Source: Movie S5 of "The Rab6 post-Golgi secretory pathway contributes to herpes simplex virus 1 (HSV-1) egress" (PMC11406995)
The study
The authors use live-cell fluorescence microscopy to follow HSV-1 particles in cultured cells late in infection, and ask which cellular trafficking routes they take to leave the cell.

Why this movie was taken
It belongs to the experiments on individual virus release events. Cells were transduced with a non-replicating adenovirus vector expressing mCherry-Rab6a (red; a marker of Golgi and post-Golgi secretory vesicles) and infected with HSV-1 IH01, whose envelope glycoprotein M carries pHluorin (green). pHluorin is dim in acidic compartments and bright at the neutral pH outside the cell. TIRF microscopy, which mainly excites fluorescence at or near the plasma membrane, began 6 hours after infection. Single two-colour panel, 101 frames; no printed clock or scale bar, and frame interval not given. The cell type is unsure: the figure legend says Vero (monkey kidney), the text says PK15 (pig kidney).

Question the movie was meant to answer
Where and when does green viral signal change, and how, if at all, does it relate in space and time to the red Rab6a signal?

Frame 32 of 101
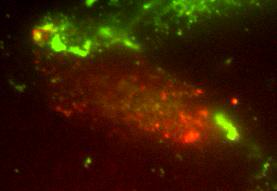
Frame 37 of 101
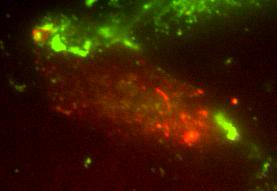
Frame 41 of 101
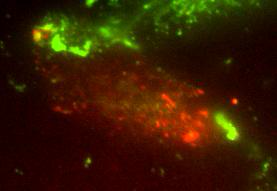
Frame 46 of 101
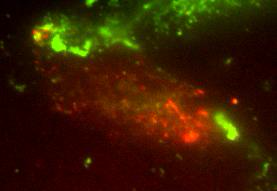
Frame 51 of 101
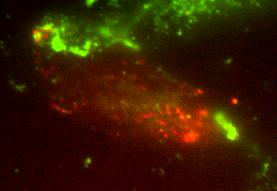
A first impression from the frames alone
One cortical site gains gM twice, first with Rab6a present and again after most Rab6a has gone. Seen: an elongated Rab6a carrier sits at this edge from about frame 29 and gathers into a compact spot. gM rises there in one frame near 60, Rab6a then falls while gM stays, and gM steps up again in place near 76 with no matching Rab6a rise. The spot is nearly pure gM by frames 78-101. Established: pHluorin brightens when an acidic lumen meets neutral medium. Inference: two virions, or one carrier with two particles, opened one after the other through the same docking site, so the Rab6a coat and the number of exposures may be uncoupled. Alternatives are a second, Rab6a-poor carrier, or a free particle sticking to the first.

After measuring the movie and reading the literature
Virus signal switches on twice at one spot
At one spot on one cell's edge, herpesvirus envelope signal jumped as a Rab6a-coated tubule collapsed there and jumped again about 3 seconds later with no clear second Rab6a arrival; two particles exposed in turn would explain it, but one particle exposed in two stages is not excluded.

This rests on 1 site in 1 cell in 1 movie, and the tests that would count particles (capsid label, pH wash, raw data) cannot be run here. 

What is seen. A Rab6a-coated tubule lies along the cell edge and collapses to a spot at frame 60. Summed over the tubule, Rab6a does not change in that frame while gM-pHluorin doubles, as expected if pHluorin meets neutral medium. Rab6a drains over about 10 frames and gM stays. At frame 76 gM steps up again in one frame (9.8 robust SD, against 8.3 for the first), in luma as well as colour. Across 104 other green spots the median ratio is 0.99. Rab6a shows no clear rise, although one or two frames are slightly high and green leaks into red. The added signal lies within 0.4 px of the first. 

What speaks against the two-particle reading. The plateau increments are similar (ratio 0.78-1.16 over 12 combinations), but straight after frame 60 the first step is clearly smaller than the second, and in the largest region the one-frame jumps are unequal, so the tidy doubling in a check is not robust. Green also dipped and recovered between the steps, as a single compartment opening in two stages might. And 8 of 95 other established green spots show a one-frame sustained rise of at least 40% at some time. The event is real, but a second rise alone does not identify a second particle. I put two particles at about 0.55 and one particle in two stages at about 0.3. Whether one carrier held both is not known. 

Repeats. 0 of 2 other movies gave a clean case. Same-site repeats exceed position jitter, which fits places where gM signal recurs; time shuffling shows no excess in S4 and a small one in S6, and the examples viewed were not staircases. 

Source paper. Fig 7C uses this event and models one particle; by my frame match its last panel, +2.5 s, falls just before the second step at about +2.9 s. The text read does not mention a second step, and reports that 17/45 events lack strong Rab6a. Fig 8B appears to show a step at an already green site. The individual traces of Supplement 1 could not be viewed. 

Literature. PRV work found nearly all single releases and a few simultaneous multiple ones. What is left as new is a pair about 2.9 s apart at one sub-pixel site: a new case of a known kind, of modest interest.

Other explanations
1) ONE PARTICLE, TWO-STAGE OPENING or movement toward the coverslip: about 0.3. For: green peaked at 2968 (frame 60), fell to about 2030 (64), recovered to about 2500, then stepped; site within 0.4 px; step size not constant. Against: step-2 level exceeds the first peak; marginal 0.37 px offset. 
2) FREE PARTICLE STICKING: about 0.07. No approaching green object in the frames viewed; landing within one 0.18 s frame and within 0.4 px is possible but unlikely. 
3) FOCUS, ILLUMINATION OR CODEC: about 0.03. Controls 0.99, global mean unchanged, luma steps. Compression does distort amplitudes. 
4) STEP 1 ONLY AXIAL APPROACH, step 2 the sole fusion: about 0.05. Against: total red conserved while green doubled and was kept. 
VARIANT of two particles: the dim gM spot of frames 1-27 is the second one; against, it lies 2.3 px away.

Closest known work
Nearest, PMC4256261 (opened at passages): PRV exocytosis releases single virions in nearly all cases, several particles simultaneously in a few of thousands of events. Same: rare multi-particle release. Left as new: a pair separated by about 2.9 s at one sub-pixel HSV-1 site, with Rab6a present at the first and no clear Rab6a rise at the second. 
PMC10883806 (opened at passages): HSV-1 exits individually at preferential sites in Vero, bulk release never seen, no preferential sites in PK15; micrometre clusters, not a staircase. 
PMC4959669 (one passage opened): PRV with Rab6a/8a/11a ensemble averages. 
PMC6605799 (opened at passages): RAB6-dependent secretion hotspots, cellular cargo. 
PMC9352052 (opened at passages): HCMV bulk release. 
PMC11795275 (search opening only): sequential compound exocytosis, beta cells.

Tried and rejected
Chroma-only codec artefact. Focus or illumination change. Repeated frames: none. Rab6a doubling at frame 60 as net arrival: it is tubule collapse. Exact 1:1 step size from a check: not robust to aperture, window and baseline, so narrowed to similar plateaus. Clean repeats in S4 and S6: not found.

